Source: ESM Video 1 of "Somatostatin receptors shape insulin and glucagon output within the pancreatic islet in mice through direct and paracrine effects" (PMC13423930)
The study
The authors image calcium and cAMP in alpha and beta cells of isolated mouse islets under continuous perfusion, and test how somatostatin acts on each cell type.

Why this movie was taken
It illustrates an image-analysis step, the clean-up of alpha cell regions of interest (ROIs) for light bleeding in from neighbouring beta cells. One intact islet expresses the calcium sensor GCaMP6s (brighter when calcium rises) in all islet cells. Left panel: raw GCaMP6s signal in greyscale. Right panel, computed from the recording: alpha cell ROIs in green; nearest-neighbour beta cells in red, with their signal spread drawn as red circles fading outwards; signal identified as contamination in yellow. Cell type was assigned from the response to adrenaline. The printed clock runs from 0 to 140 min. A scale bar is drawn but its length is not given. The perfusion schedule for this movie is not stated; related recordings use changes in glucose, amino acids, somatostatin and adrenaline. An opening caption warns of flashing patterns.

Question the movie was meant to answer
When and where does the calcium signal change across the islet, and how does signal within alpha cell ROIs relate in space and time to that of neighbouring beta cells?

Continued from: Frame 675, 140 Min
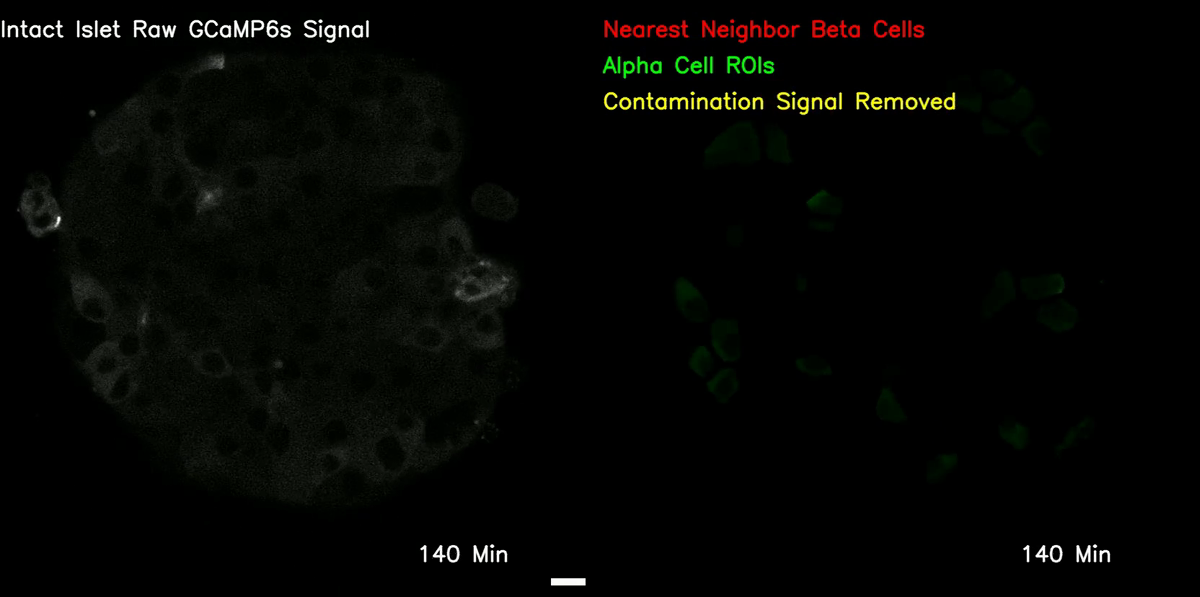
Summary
In this islet, gap-junction-coupled beta cells probably pulse as a group, while alpha cells follow their own inputs. The stimuli come from a labelled recording of the same islet (ESM Video 2). In 5.5 mM glucose GCaMP6s shows a quiet islet with scattered firing. After 16.8 mM glucose at about 12 min the beta cells rise near-synchronously at 13, then pulse every two to four minutes until 40 while many alpha cells stay dark. Amino acids activate both types by 42. Beta cells then hold a slowly sagging plateau while alpha cells flash singly. Somatostatin (about 62 to 72) silences many alpha cells reversibly, with little separable effect on beta calcium. Both types fall by 94 after amino acid withdrawal, and beta cells resume smaller bouts in high glucose. Adrenaline at 112 fires alpha cells and silences beta cells. Its washout, with a return to 5.5 mM glucose, allows one beta pulse at 125 to 126, then silence. Potassium chloride at 132 depolarises both types; they return near baseline by 138.

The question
The movie answers it partly. Timing is clear: beta calcium changes across most of the islet within minutes, whereas alpha calcium changes cell by cell except during shared stimuli. During beta pulses (13, 18, 33 min), signal in many alpha ROIs hugs beta-facing edges and fades with the beta cells, as bleed-through predicts. At 65 to 79 and 115 min much alpha signal is independent of beta calcium. The correction looks imperfect: an inner ROI stays partly flagged at 132 without visible beta spread, and the same ROI is almost wholly flagged at 132 to 135 while its cell far outshines its surroundings. The cell pattern in focus also changes between the early pulses and the adrenaline response, so fixed ROIs, such as the large rim one, may cover different cells at different times. Single-plane images without corrected traces cannot measure the error.

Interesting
1. Central beta cells trail the rim in several rises (13, 36, 104, 132 min) by a quarter of a minute to a minute, yet fall together with it (34) or slightly later (127, 135). This could be a gradient in excitability, coupling or perfusate arrival; moderately sure. Test with multi-plane imaging, single-cell stimulation and gap-junction block.

2. Near the inner alpha pair, one angular cell with a process fires out of step with the beta pulses up to 40 min, often as they end (16, 31, 34, 39); a similar cell flashes there at 93, 132 and 138. It may be a delta cell signalling through its process, but alpha cells show processes too. The firing is clear, the identity unsure. Test with somatostatin and glucagon staining after imaging, or a delta-specific reporter.

3. Somatostatin flattens many alpha cells but some keep flashing, and the beta plateau persists. Alpha cells may be more sensitive, or glucose plus amino acids may protect beta cells. I am sure of the alpha effect, less of the beta one. Test with graded doses at weaker drive.

4. Beta silence alone does not switch alpha cells on (35, 129 min), in high or low glucose. Alpha cells may need their own drive, or somatostatin may outlast the beta pulse. Test by silencing beta cells with and without somatostatin receptor antagonists.

